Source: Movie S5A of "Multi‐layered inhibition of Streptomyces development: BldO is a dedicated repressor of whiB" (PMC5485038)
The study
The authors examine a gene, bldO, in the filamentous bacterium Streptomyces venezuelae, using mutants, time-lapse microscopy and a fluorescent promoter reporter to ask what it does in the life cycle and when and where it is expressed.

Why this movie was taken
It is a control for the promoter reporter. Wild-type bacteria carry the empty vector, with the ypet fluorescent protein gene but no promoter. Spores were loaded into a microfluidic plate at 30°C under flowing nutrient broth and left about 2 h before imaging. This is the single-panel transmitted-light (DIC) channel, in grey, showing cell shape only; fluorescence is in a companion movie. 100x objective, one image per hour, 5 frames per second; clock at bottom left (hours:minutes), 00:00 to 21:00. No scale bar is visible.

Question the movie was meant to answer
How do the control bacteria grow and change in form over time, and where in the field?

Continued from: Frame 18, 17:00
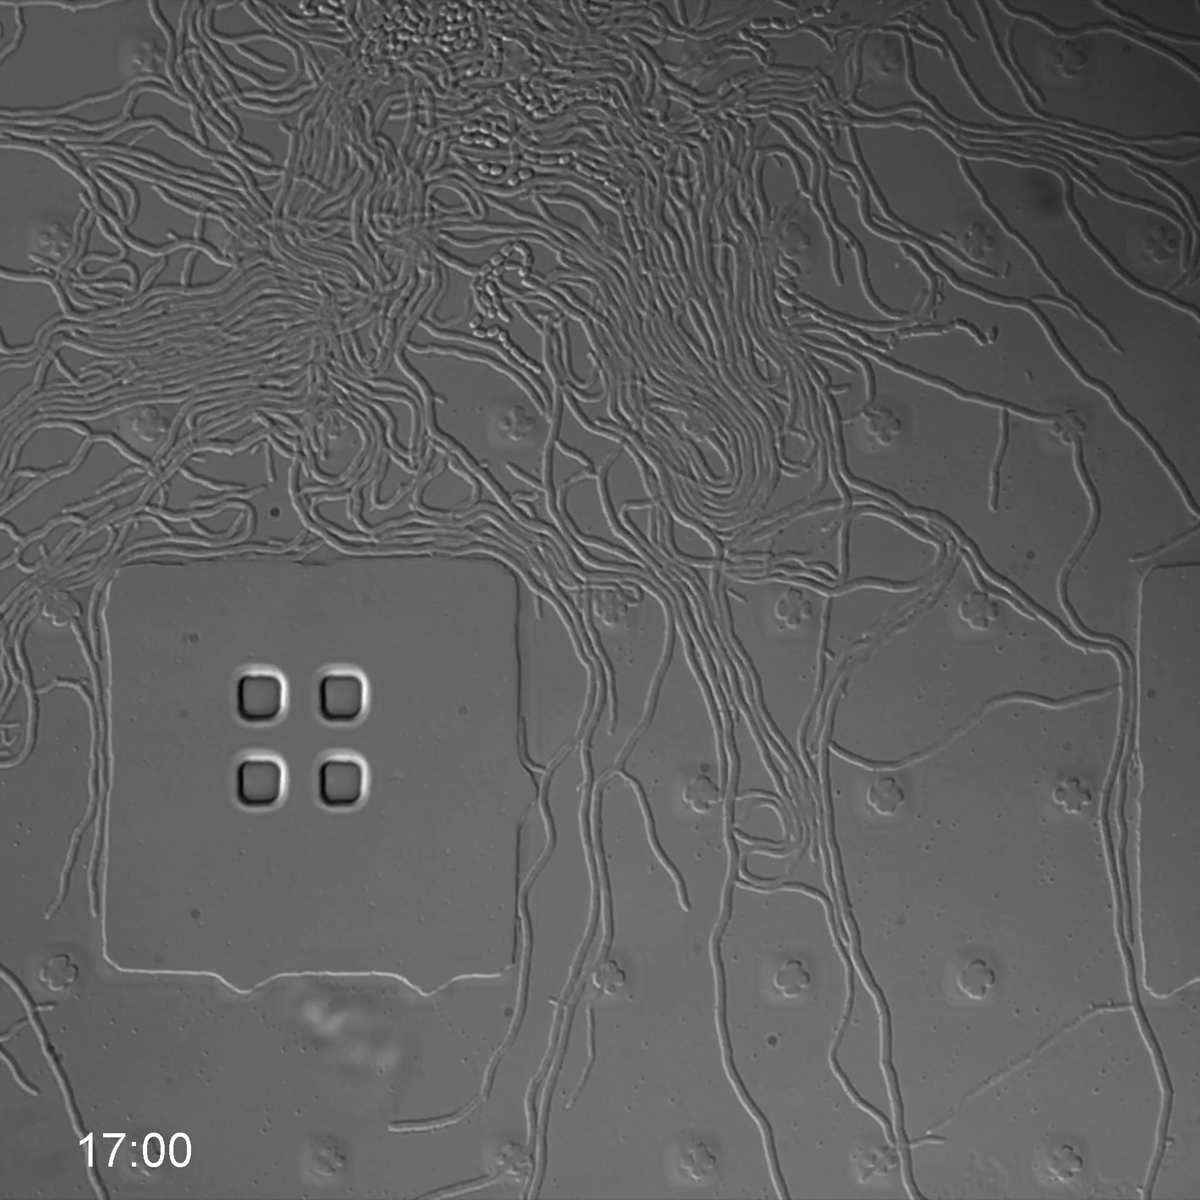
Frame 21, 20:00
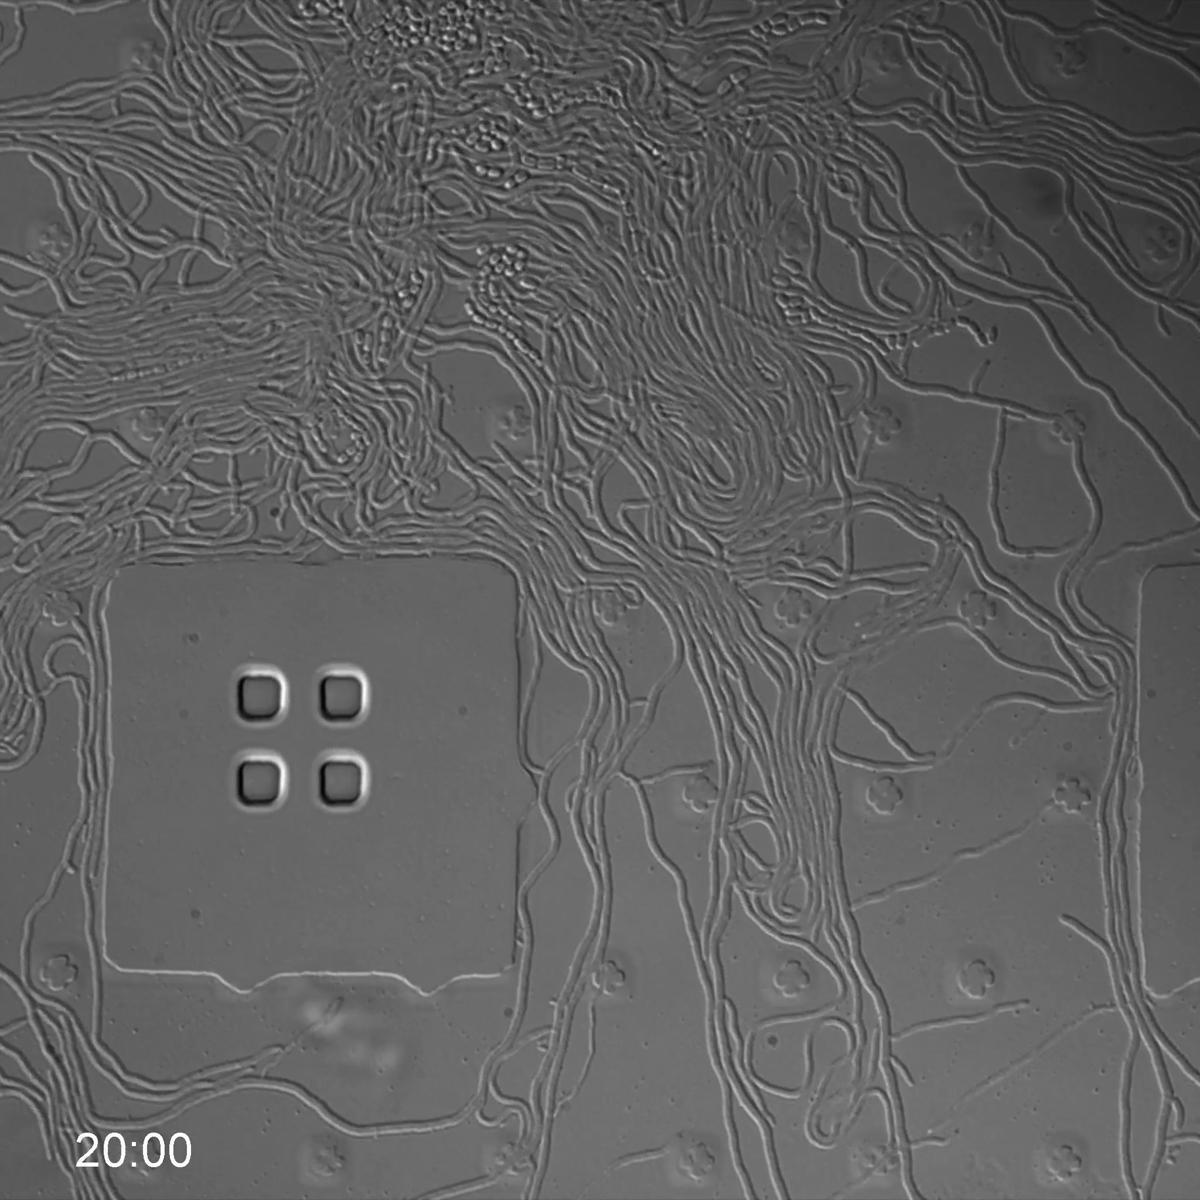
The colony is running two programmes side by side: spores mature in the older core while vegetative tips go on colonizing open space. In the chain just below the core, joined compartments became rounder and more distinct by 19:00-20:00, some apparently loosening into a cluster. A neighbouring chain to the right also swelled into plumper compartments. In other work, maturing spores thicken their walls and condense their chromosomes; rounding and loosening fit that stage, but DIC cannot show either directly.

New hyphae have committed too, several of them within the same hour. By 18:00 beads had appeared in a bundle left of the first chain, inside the coil around the third-row post, and along one filament deep in the large left-hand bundle. That filament's neighbours on both sides stayed smooth through 20:00. Sporulation is therefore patchy even within the core, so position and age alone are unlikely to set its timing.

At the front, the hypha below the large block grew leftward to meet another group by 19:00. A faint strand reaching a lower-right post lengthened too, so it is probably a living, out-of-focus hypha rather than an empty wall.

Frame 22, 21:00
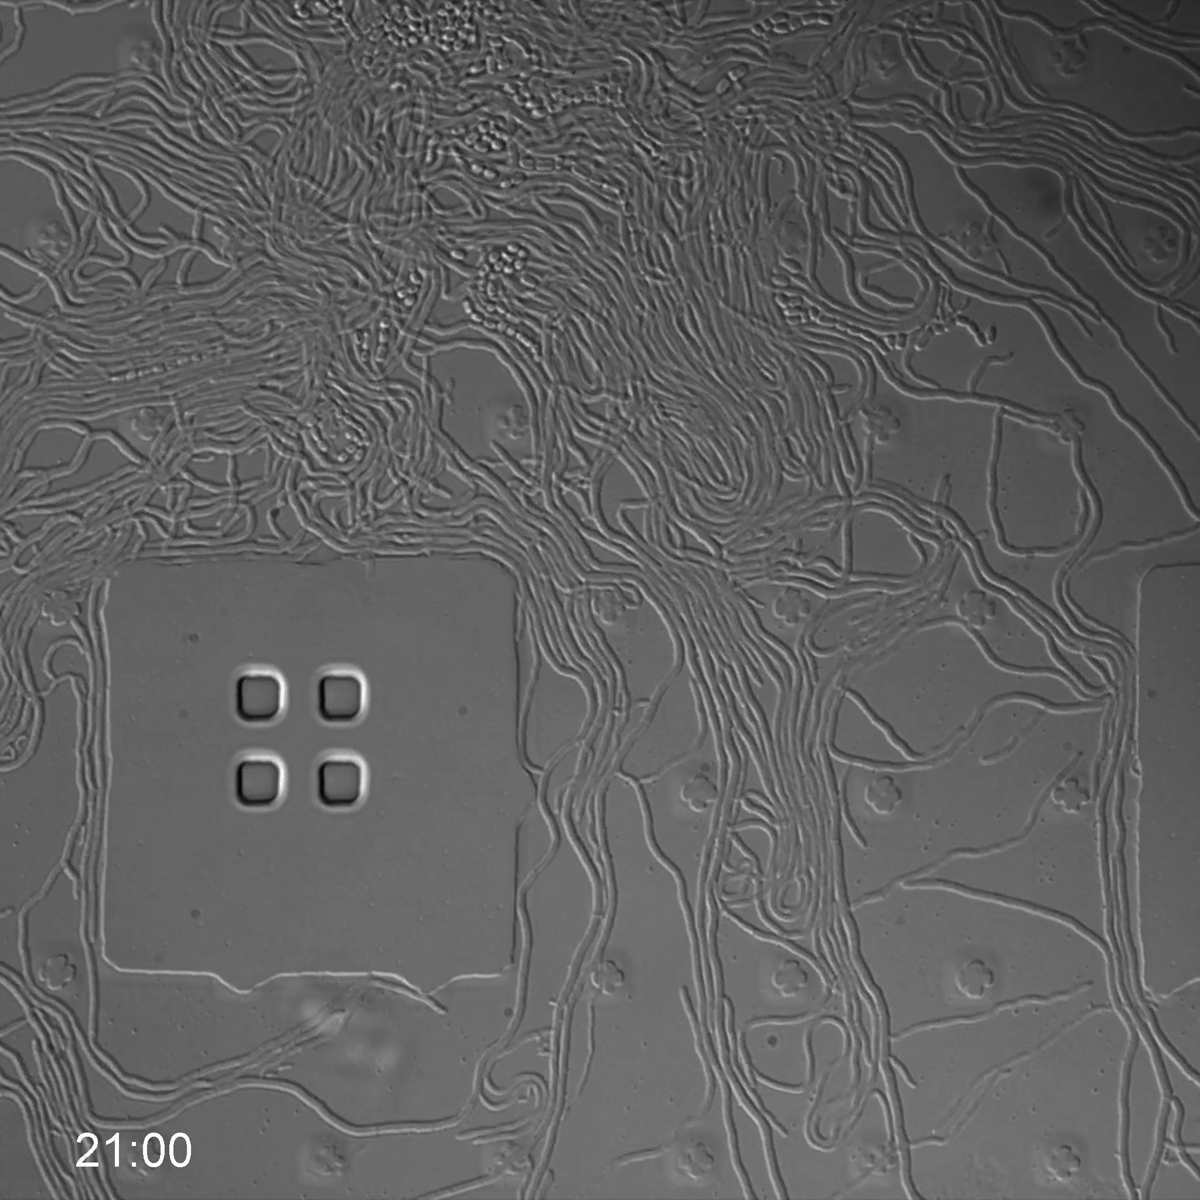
The colony ends the movie still running both programmes, and in this last hour vegetative growth changed more than sporulation. The quickest visible tip belongs to a branch of the right-hand bundle: a short stub at 20:00, it crossed much of the open space toward the central bundle and now almost meets a strand coming the other way. That strand has itself grown past its post, further supporting a living hypha. Fresh branches leave the central bundle, others curl within it or emerge below the large block, so the flowing broth evidently still supports growth there.

In the core, the existing chains kept their rounded compartments, and no new beaded hypha is convincing. Maturation may continue inside the spores, but DIC cannot show it, and no spores clearly dispersed.

This control has therefore gone from germination through mycelium to spore chains, giving its companion fluorescence channel background from both vegetative and sporulating hyphae. DIC alone says nothing about bldO expression.

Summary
*Streptomyces venezuelae* grows by inserting new wall at hyphal tips, and branching adds further tips. In other work, DivIVA directs this growth and FtsZ ladders later cut hyphae into spores. Here one visible founder beside a top-row post, very probably a spore, enlarged over two hours and became a small forked cell by 03:00. Two main arms extended by 04:00, a third outgrowth left its other end by 05:00, the first side branches appeared at 06:00, and visible hyphal length roughly doubled each hour until a branched mycelium had formed by 08:00. By 14:00 hyphae packed the core in bundles, while tips followed walls and passed posts toward open space.

Sporulation began beside the founder: a hypha smooth at 12:00 was notched at 13:00 and divided into separate compartments by 14:00. Spore-like compartments were widespread in that part of the core by 17:00, new chains appeared in several other places by 18:00, and compartments became rounder by 19:00-20:00. Smooth hyphae kept extending and branching to 21:00, so growth and sporulation overlapped in one colony. Local depletion or signals in the crowded core probably favour sporulation, but the movie does not measure them.

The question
The movie answers the question clearly for shape and partly for timing and origin. The control swells, germinates beside a top-row post by 03:00, forms a branching mycelium (08:00), fills the core and spreads past the lower posts (14:00-17:00), and sporulates mainly in the older core and on some branches to its right (13:00-21:00). The front stays mostly smooth and growing at 21:00. The vector therefore does not block development, though without an untransformed strain subtle delays cannot be excluded. Hourly frames blur the onset of septation, and hyphae crossing the field edges leave other founders possible. DIC shows neither spore maturity nor the fluorescence background.

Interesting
1. Sporulation is patchy: beaded and smooth hyphae lie side by side from 14:00 to 21:00, and by 18:00 a single filament deep in the left-hand bundle had beaded between smooth neighbours. Hyphae may commit individually, through differences in age, regulator level or local nutrients. The pattern is clear; its cause is uncertain. Imaging FtsZ and a WhiA/WhiB-dependent reporter while changing flow or medium would test this.

2. Tip arrest has different outcomes. A right-hand branch slowed after 14:00, stopped by 15:00 and was beaded by 17:00, close to the timing known for this species, in which spores separate about 2.5 hours after tip growth stops (PMC4852455). The leading hypha stopped by 12:00 without visibly sporulating, and the cross-link at its end was a neighbour's branch. Arrest may belong to septation in one case and reflect damage or DivIVA loss in the other. I am fairly sure of the first sequence, less of the second cause. DivIVA and FtsZ imaging every few minutes would help.

3. New hyphae pack into parallel bundles and curl into loops, even near the front (21:00). Confinement, surface adhesion or tip guidance could cause this. The pattern is clear, the mechanism a guess. Varying ceiling height, post spacing and flow direction would separate these.

